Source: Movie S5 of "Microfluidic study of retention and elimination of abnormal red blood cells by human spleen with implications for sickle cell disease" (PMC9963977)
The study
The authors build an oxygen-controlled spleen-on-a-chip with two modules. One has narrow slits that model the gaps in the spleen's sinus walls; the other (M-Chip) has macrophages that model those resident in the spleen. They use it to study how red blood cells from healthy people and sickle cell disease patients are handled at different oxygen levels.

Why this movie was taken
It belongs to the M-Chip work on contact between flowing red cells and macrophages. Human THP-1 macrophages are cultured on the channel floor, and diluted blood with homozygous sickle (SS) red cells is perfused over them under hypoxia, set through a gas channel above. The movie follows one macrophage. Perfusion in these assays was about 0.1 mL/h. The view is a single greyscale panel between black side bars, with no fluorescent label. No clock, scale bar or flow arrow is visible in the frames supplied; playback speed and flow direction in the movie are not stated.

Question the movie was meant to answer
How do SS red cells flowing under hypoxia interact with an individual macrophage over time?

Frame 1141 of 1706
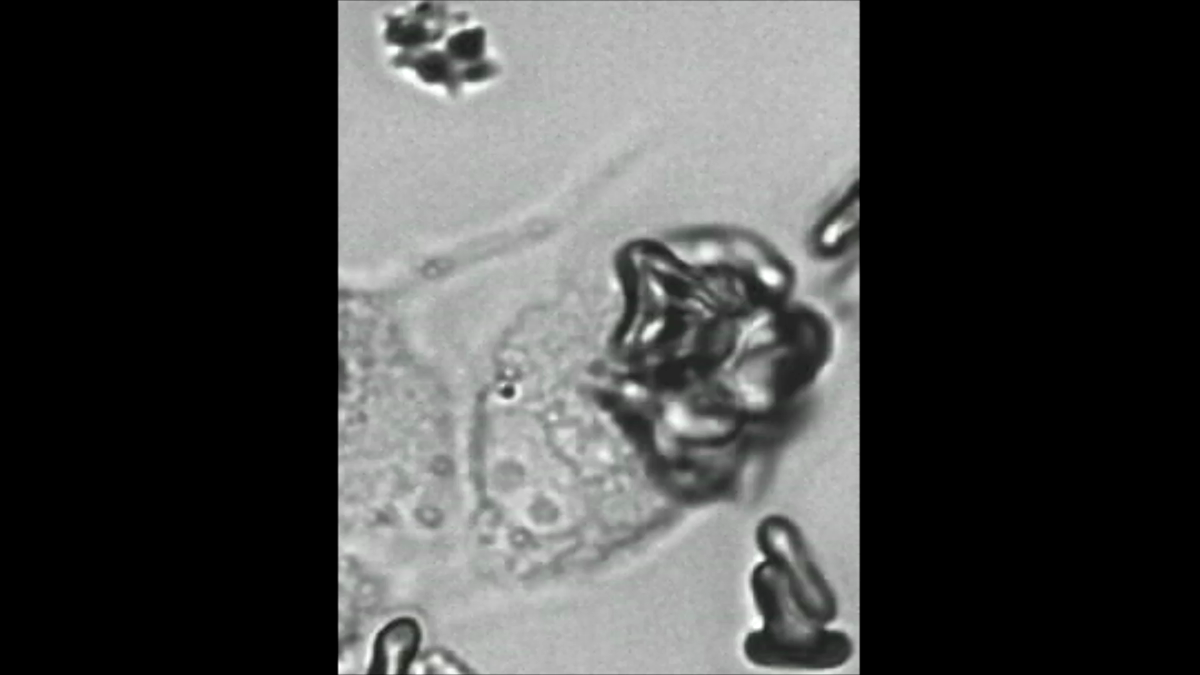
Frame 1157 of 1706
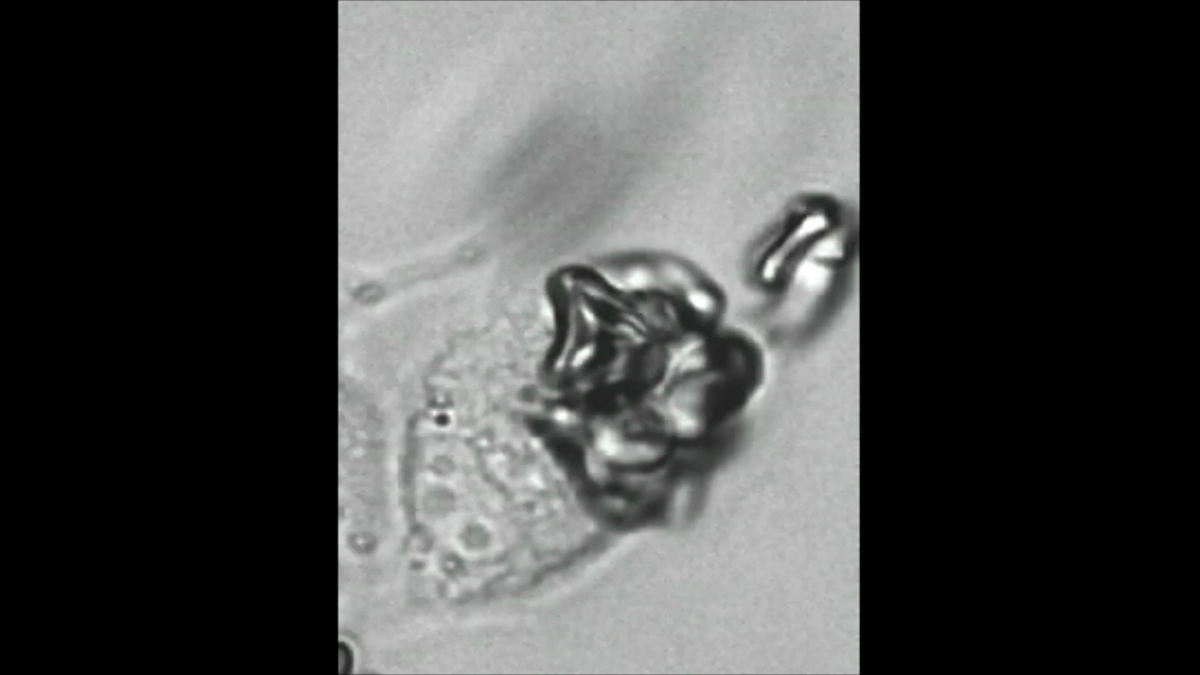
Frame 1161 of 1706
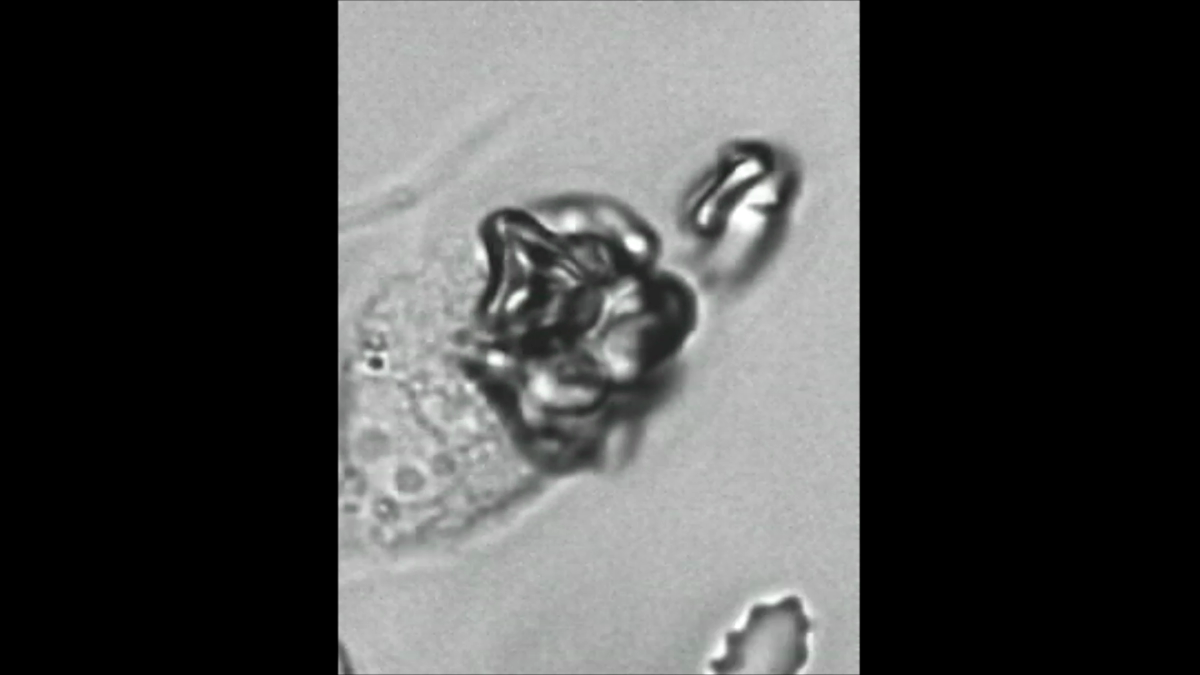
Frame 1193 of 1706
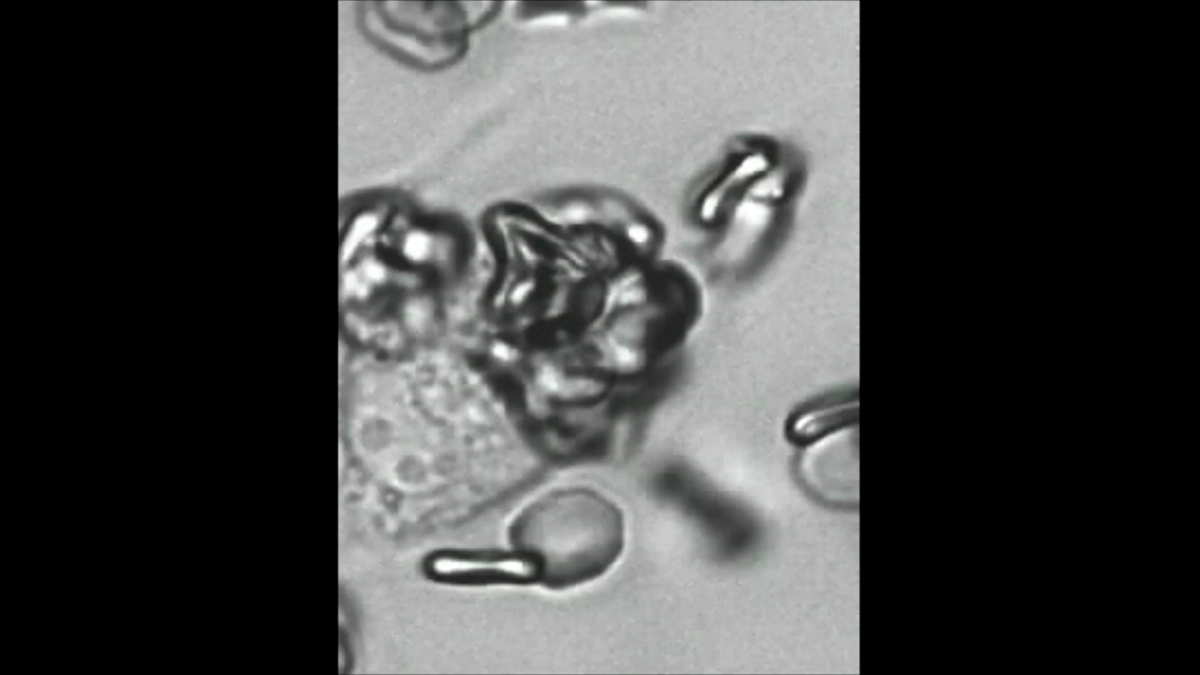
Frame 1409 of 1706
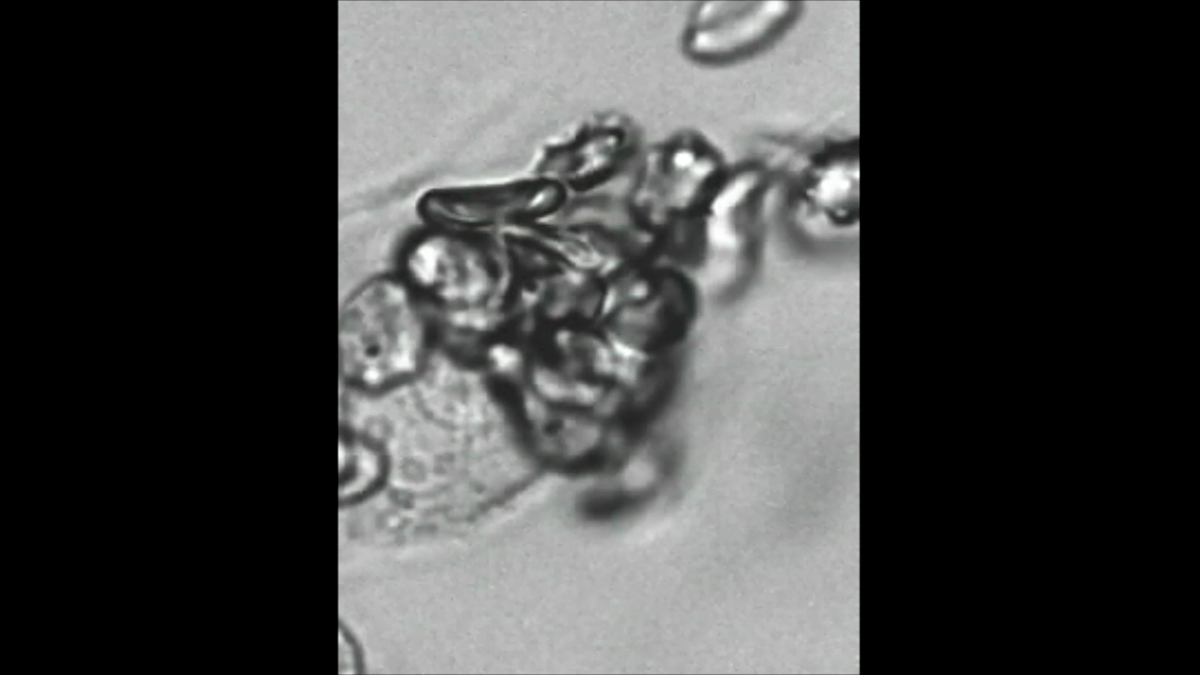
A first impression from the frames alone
A captured outlier moves against the stream and closes the gap to the cluster. Seen: at frame 1266 a clear gap separates the folded outlier from the cluster. At 1315 its near end touches the cluster and its pale partner has also moved slightly inward, while the cluster's outer knob has not moved, so this is no view shift. Free cells travel from the nuclear end toward this side, so the outlier's near end moved upstream. The notes favour a push by the cell arriving beyond it, but an arrival carried downstream does not obviously push upstream. Inference: the outlier may pivot on an attached foot, recoil on a stretched membrane tether, or be pulled by a contracting macrophage process. Active pulling would mean the macrophage gathers cells beyond its body.

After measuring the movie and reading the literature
Hanging blood cells jolted as another sticks
In one event, a pair of sickle red cells hanging just downstream of a macrophage-bound clump was shifted sideways and slightly back into the clump within about a second, as another red cell arrived and stuck to its outer side, which fits a passive mechanical jolt better than the macrophage reeling the cells in, although the cause was not tested.

Two tests needed to settle the cause could not be run: showing that contact came before motion, because only every third frame is available, and seeing any strand or contractile process, because nothing is labelled. A third test, asking whether contact alone moves the pair, was run and went partly against a simple push.

Sickle red cells collect on the downstream side of this macrophage, and from about frame 1006 a folded cell and a paler partner hang just beyond the cluster. The first reader saw the pair close its gap and asked whether the macrophage was drawing it in against the stream.

The movement is real, and it is one event in one cell. Spots on the pair shift by 47, 40 and 28 px (roughly 2-3.4 um) between frames 1294 and 1306, while the cluster moves about 2 px. The pair then stays still. Before this it had fluttered and drifted inward by only a few pixels.

The field just outside the pair is empty in 6 of 6 sampled frames through 1294. At 1297 a red cell lies against the outer flank and the first displacement appears in that same frame. That cell stays, with a strand to the pair clear later. Yet brushing by cells that did not stick produced a large shift in 0 of 3 episodes before the jump and 0 of 3 after it, and a sickled cell resting on the seated pair also caused none by eye. So the link is to one sticking arrival, not to contact in general, and recoil of a hidden strand remains a serious rival.

The upstream puzzle is softer than it seemed. Published arrows put bulk flow up and right, and the move is about equally upstream and cross-stream to it. One weakly tracked doublet suggests steeper local flow, which would make the move mainly sideways. The outer end moved most, suggesting tipping, but a rigid in-plane pivot does not fit.

Active pulling has no direct support: no process reaches the pair in flattened medians. It is not excluded.

Four other macrophage movies contain no comparable arrival and do not test it. Fig. 3B prints the separated and joined states without comment, and the text describes clustering on attached cells. A companion paper describes aggregates capturing or slowing passing cells. What is left as new is one small mechanical instance within that known clustering.

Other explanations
1. Recoil of a stretched strand, or loss of one of two attachments, possibly triggered by the newcomer: about 25%. For: brushing alone did not move the pair far (0 of 3), so something more than a knock may be needed; the small inward step at 1219-1225 came after the doublet left; strands are visible later. Against: no strand to the cluster is seen before 1297. Test needed: membrane dye at full frame rate; not possible here.
2. Active pull by a macrophage process: about 6%. For: the gap closes toward the cluster; the pair had already drifted slowly inward by several px before the jump; in S10 a macrophage takes in a cell first held at a distance. Against: no process seen reaching the pair, onset coincides with the newcomer, motion stops after the jump. The inferred peak near 4 um/s seems fast for retraction, but the speed paper recalled could not be opened, so this is a lead only. Test needed: F-actin label or inhibitor.
3. Local flow reversal: about 3%. Not measured; the automated flow map failed. By eye neighbouring cells keep going up-right.
4. Stage or focus change: about 1%; cluster moved about 2 px.

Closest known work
PMC9963977 (source, opened): same movie; clustering of sickle cells on already attached cells and, in Fig. 3B, the before and after states. Differs: no account of an attached pair being displaced.
PMC10752522 (opened, passages) is the nearest other paper: sickle-cell aggregates on macrophages capture or slow flowing cells ('cluster' and 'transitive' filtration), velocity around macrophages about 150 um/s. Left as new: one instance of a held pair shifting back into the cluster as another cell sticks to it.
PMC8228733 (opened, passages): adhered red cells form tethers in shear; no macrophage or collision.
PMC3791455 (abstract only): macrophage filopodia hook surface-bound bacteria; different target, no flow-borne newcomer.
Kress 2007 filopodia pulling (recalled, not openable): a lead only.

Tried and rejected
Fixed-template tracking through the jump: scores 0.6-0.7, wrong matches; replaced by spot centroids. Automated free-cell flow map: 38 links, mostly wrong. Hand-seeded free-cell tracks: only the slow floor cell reliable (0.79-0.92); disc tracks failed and the doublet scored 0.53. Rigid rotation fit: poor. Search for a macrophage process in flattened medians: none before the jump, while the upper-left process was visible by the same method. Contact-versus-shift control: usable before the jump (3 episodes), largely unusable after 1318. My earlier claim that any collision explains the jump was narrowed after this.

